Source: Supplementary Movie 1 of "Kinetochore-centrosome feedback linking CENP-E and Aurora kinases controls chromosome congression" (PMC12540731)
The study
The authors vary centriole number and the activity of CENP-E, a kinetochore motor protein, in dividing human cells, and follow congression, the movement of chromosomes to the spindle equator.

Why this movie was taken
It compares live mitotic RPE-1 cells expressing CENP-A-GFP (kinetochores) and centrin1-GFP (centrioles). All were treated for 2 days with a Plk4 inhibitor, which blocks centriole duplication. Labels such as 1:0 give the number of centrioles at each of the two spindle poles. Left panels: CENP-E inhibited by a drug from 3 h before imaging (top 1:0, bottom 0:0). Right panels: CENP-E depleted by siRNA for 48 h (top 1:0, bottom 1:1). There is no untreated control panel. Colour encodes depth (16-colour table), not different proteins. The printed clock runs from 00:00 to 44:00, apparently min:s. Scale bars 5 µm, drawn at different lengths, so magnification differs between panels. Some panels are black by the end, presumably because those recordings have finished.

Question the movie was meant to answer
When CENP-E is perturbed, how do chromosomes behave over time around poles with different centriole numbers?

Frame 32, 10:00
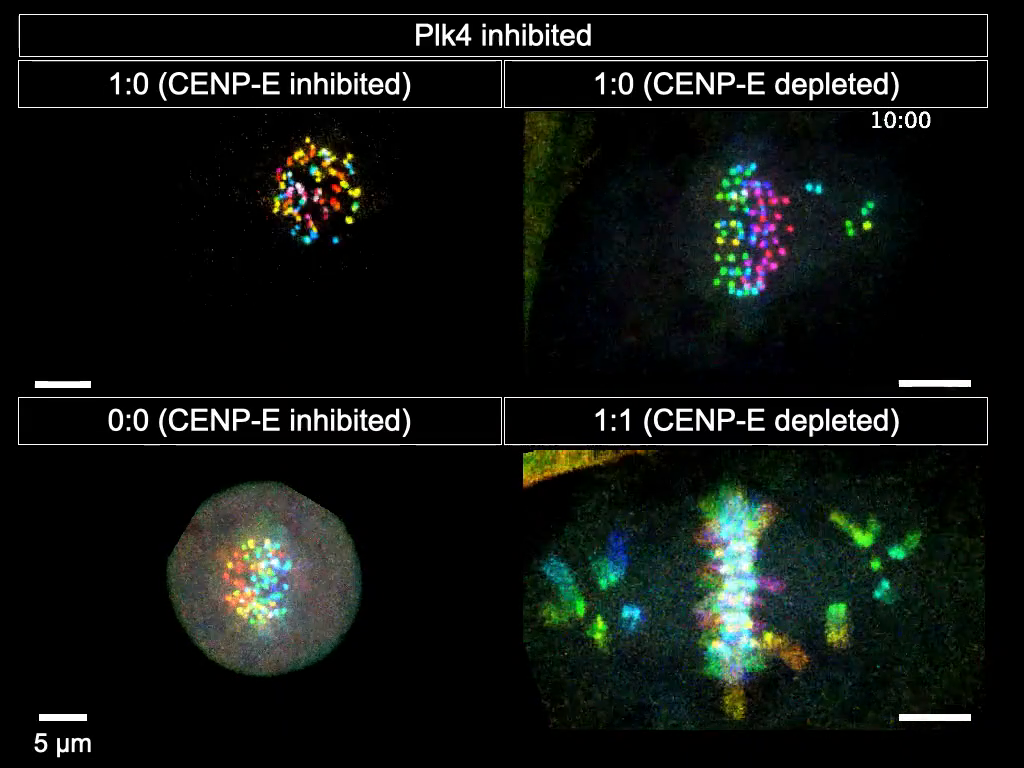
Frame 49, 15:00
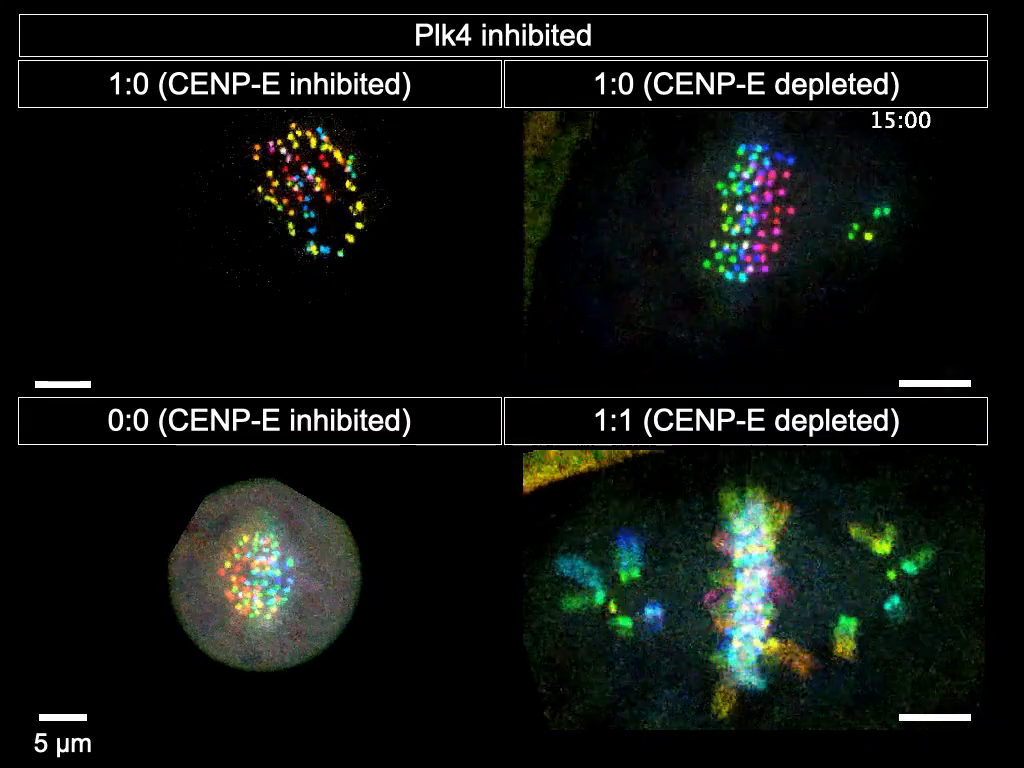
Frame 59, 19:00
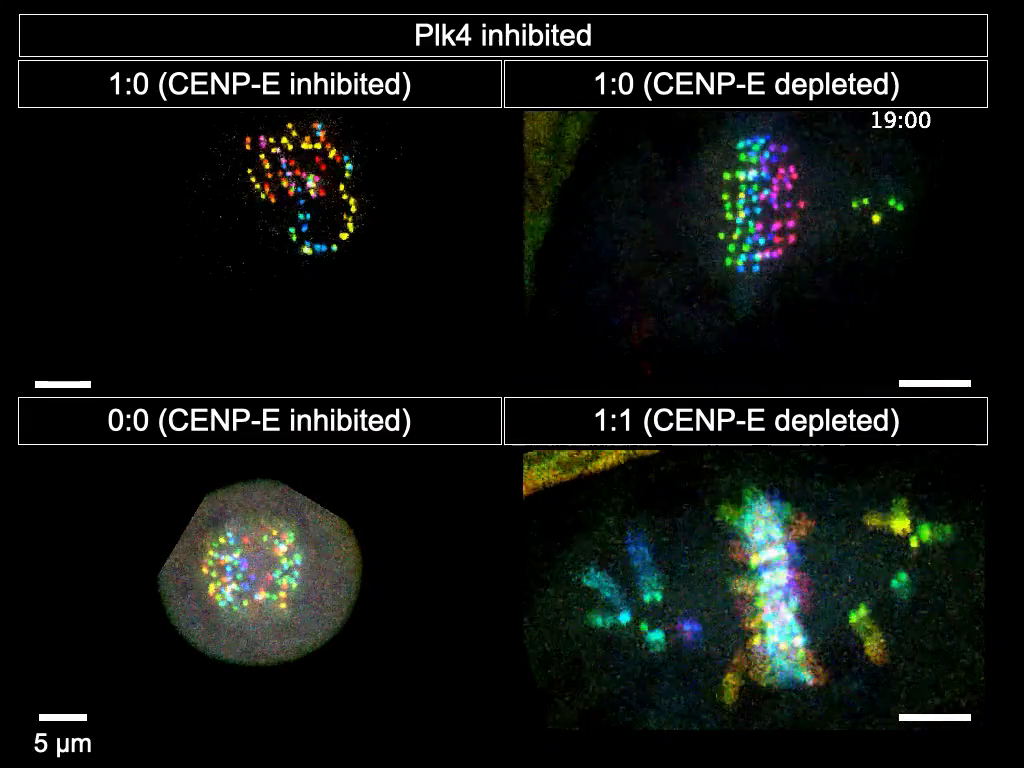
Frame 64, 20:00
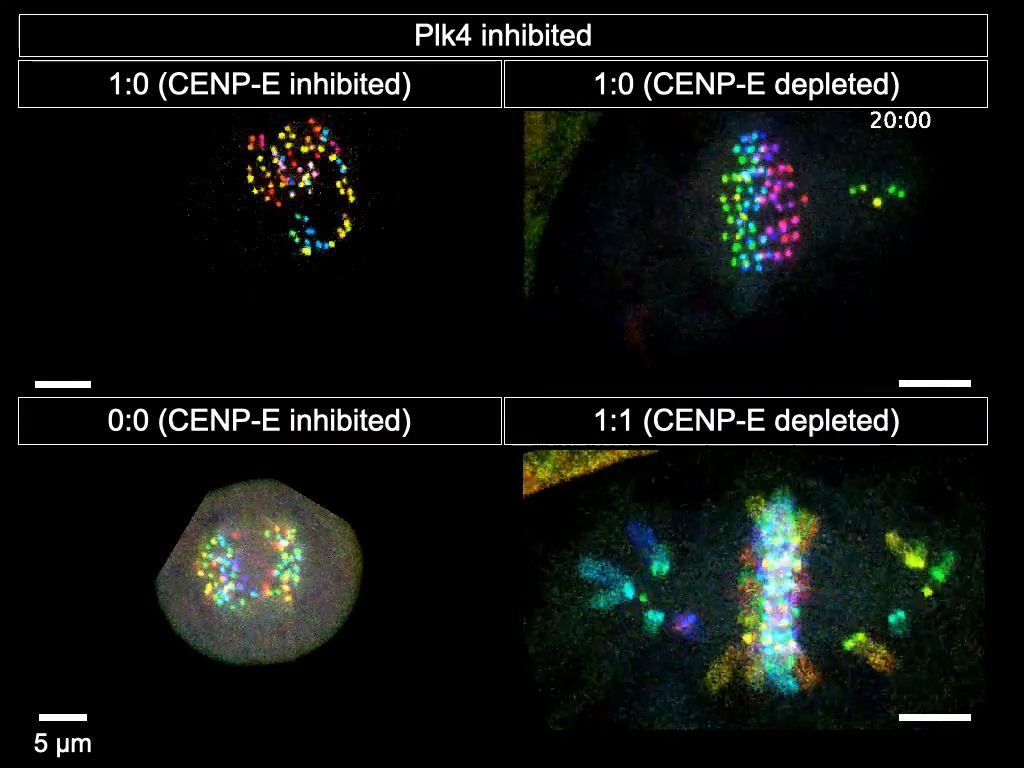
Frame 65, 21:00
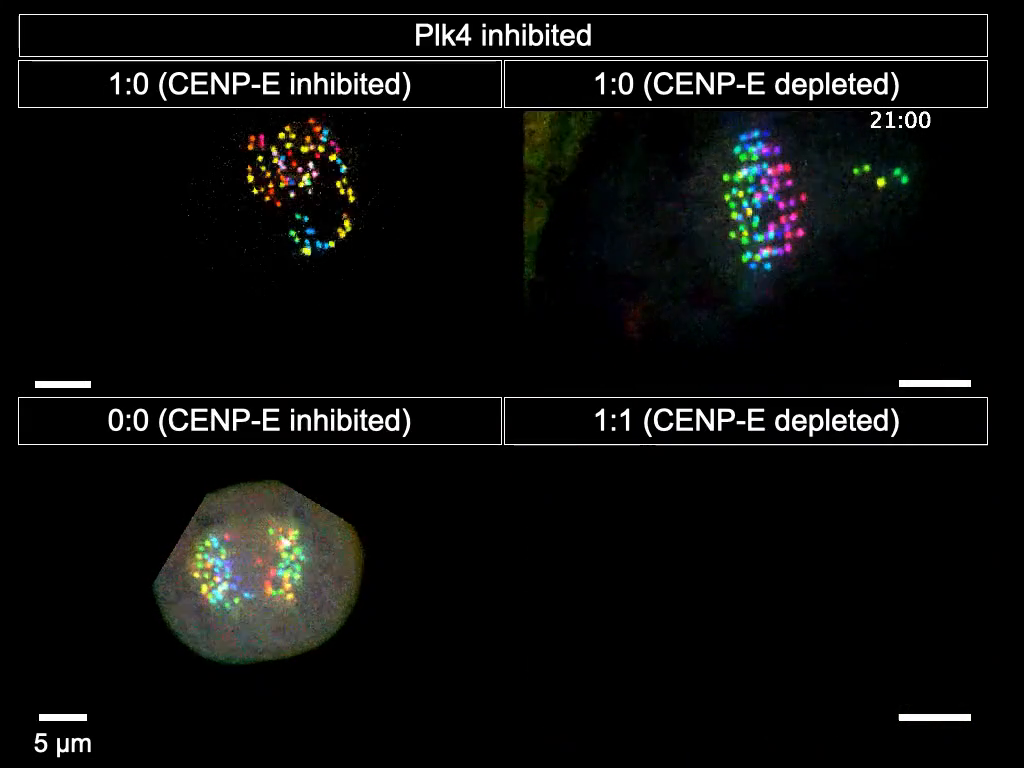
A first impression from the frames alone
A long-stalled chromosome swings round so its kinetochores lead just as it starts to advance. Seen: for about 15 min this chromosome stays roughly 6 µm from the plate while its arms wag from one side to nearly parallel with the plate. Between about 17:00 and 20:00 the arms swing outward to trail and the kinetochores move about 1.5 µm toward the plate, then pause. Inference: the pivot and the move together suggest a discrete change in attachment, for example a sister gaining microtubules from the far pole, followed by force at the kinetochore. Chromokinesin pushing on arms would more naturally leave the arms level or leading. Caution: the spindle tilts at 18:00-19:00 and returns by 20:00, and the recording ends before arrival.

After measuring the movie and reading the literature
Stalled chromosome advances, then its arms swing back
In one dividing human cell depleted of the motor CENP-E, one chromosome that had hovered near a pole for about 16 minutes began moving towards the middle and its arms then swung back to trail behind its attachment points; the cause was not imaged.

First, what failed. My earlier version said the sister kinetochores spread apart in the minute the chromosome set off. That rested on hand-picked peaks with several time points left out. Fitting every time point gives 0.72 ± 0.09 µm before and 0.80 ± 0.08 µm after, with heavy overlap, so the claim is withdrawn. I also called a second chromosome a repeat of the order of events. It is not: its arms were already trailing when the movie began. Tests of cause, namely microtubules, attachment markers or chromokinesin loss, cannot be run on this movie.

What stands is one event in one chromosome of one CENP-E-depleted 1:1 cell. The panel holds 21 images at one-minute spacing, each repeated. For 16 minutes the kinetochores hovered 6.8-8.0 µm from the plate while the arms wagged between leaning to the plate and parallel with it. By 20 min the arms trailed by about 60°, robust to segmentation threshold once background is excluded, and the kinetochores had gained 1.4 µm. The gain exceeds every quiet four-minute excursion when measured from the plate or either pole. Six of eight polar chromosomes showed no comparable inward shift, so tilt or drift is a poor explanation.

The order differs from the title. The largest kinetochore step, 0.6-1.0 µm, came at 16-17 min with almost no arm turn; the large swings followed, the last with the kinetochores nearly still. That is one of one testable onset. The chromosome's centroid gained only 0.4 µm net, within its quiet range, so much of the later change is rotation.

The likeliest account is ordinary kinetochore-led congression with the arms dragged behind. Kinetochores also led in the second chromosome measured, which reached the plate. Whether the pull reflects biorientation or lateral transport by residual motor is untested. A neighbour moved off in the same minute; one coincidence cannot establish a shared trigger, and two other chromosomes at that pole stayed.

The source paper already plots the kinetochore part: plate distance, sister spacing and angle in Supplementary Fig 2c-f and velocity in Fig 2a. Figs 1-4 and 6 were viewed; Fig 5, on HeLa cells with mutant Hec1, was not. The nearest known work, the companion paper PMC12540835, reports the same kinetochore dynamics without CENP-E and ties them to end-on conversion. I found no arm-swing description in the passages read. What remains as new is a single, mechanically expected detail: arms turning to trail after the kinetochores first move.

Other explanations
1. The pivot itself marks a discrete attachment change followed by force, as the reader proposed (about 10%). For: pivot and move share a 4-min window. Against: the largest KT step comes first in the single testable onset; quiet steps in angle and distance are uncorrelated (r=-0.14). 1-min sampling cannot exclude it.

2. Lateral transport by residual CENP-E or another motor (about 25%, raised since the sister-stretch evidence failed). For: kinetochores would also lead; siRNA may be incomplete in this cell. Against: nothing measured here.

3. Rotation about a nearly fixed centre, with little translation (about 10%). For: net centroid gain 0.38 µm lies in the quiet range. Against: at 16-17 min KT and centroid moved together (0.72 and 0.56 µm) with little rotation.

4. Polar ejection force on arms as the main drive (about 5%). Against: arms end up trailing. It was not perturbed here.

5. Tilt, plate-fit or drift artefact (about 5%). Against: three frames, stable pole distance, 6 of 8 other-behaving chromosomes. Full 3D is not available.

6. Shared release at the right pole (about 15%, compatible with the others). For: C moves 1.0 µm in the same minute. Against: plate-to-right-pole distance grows 0.5 µm then, one coincidence, and 2 other chromosomes at that pole did not leave.

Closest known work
Nearest: PMC12540835 (companion; passages read). Same: slow-then-fast kinetochore movement, increasing sister spacing and reorientation towards the spindle axis, including without CENP-E, attributed to end-on conversion; Kid and KIF4A co-depletion did not stop congression after Aurora B inhibition. Differs: no arm measurement found. Left as new: one example of arms swinging to trail after the first kinetochore step. The sister-spacing rise they report was not reproduced at this onset.

PMC12540731 (source; passages and figures). Same kinetochore traces in Supp Fig 2; arms not followed.

PMC9101661 (passages read). Sister axis turns and spacing rises in congression; arms are not a prerequisite. It concerns sisters, not arm swing.

PMC5372006 (passages read). Chromokinesins set arm orientation and polar ejection; no swing at congression onset in the passages read.

PMC4081566 (lateral to end-on conversion): search listing only, not opened.

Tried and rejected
Sister stretch at onset: claimed from selected peak pairs in my first version, rejected by a fit at all time points. Lower-left chromosome as a repeat of the order: rejected, arms already trailing. Automatic kinetochore-end choice flipped at t3, 11, 12, 14, replaced by hand seeds with refinement; lower-left kinetochores are hand-placed. Tilt and plate-fit error: tested and rejected. Longer pause: repeated frames. Sister-axis turn: not clear. Hue was not converted to depth because the range is not given.

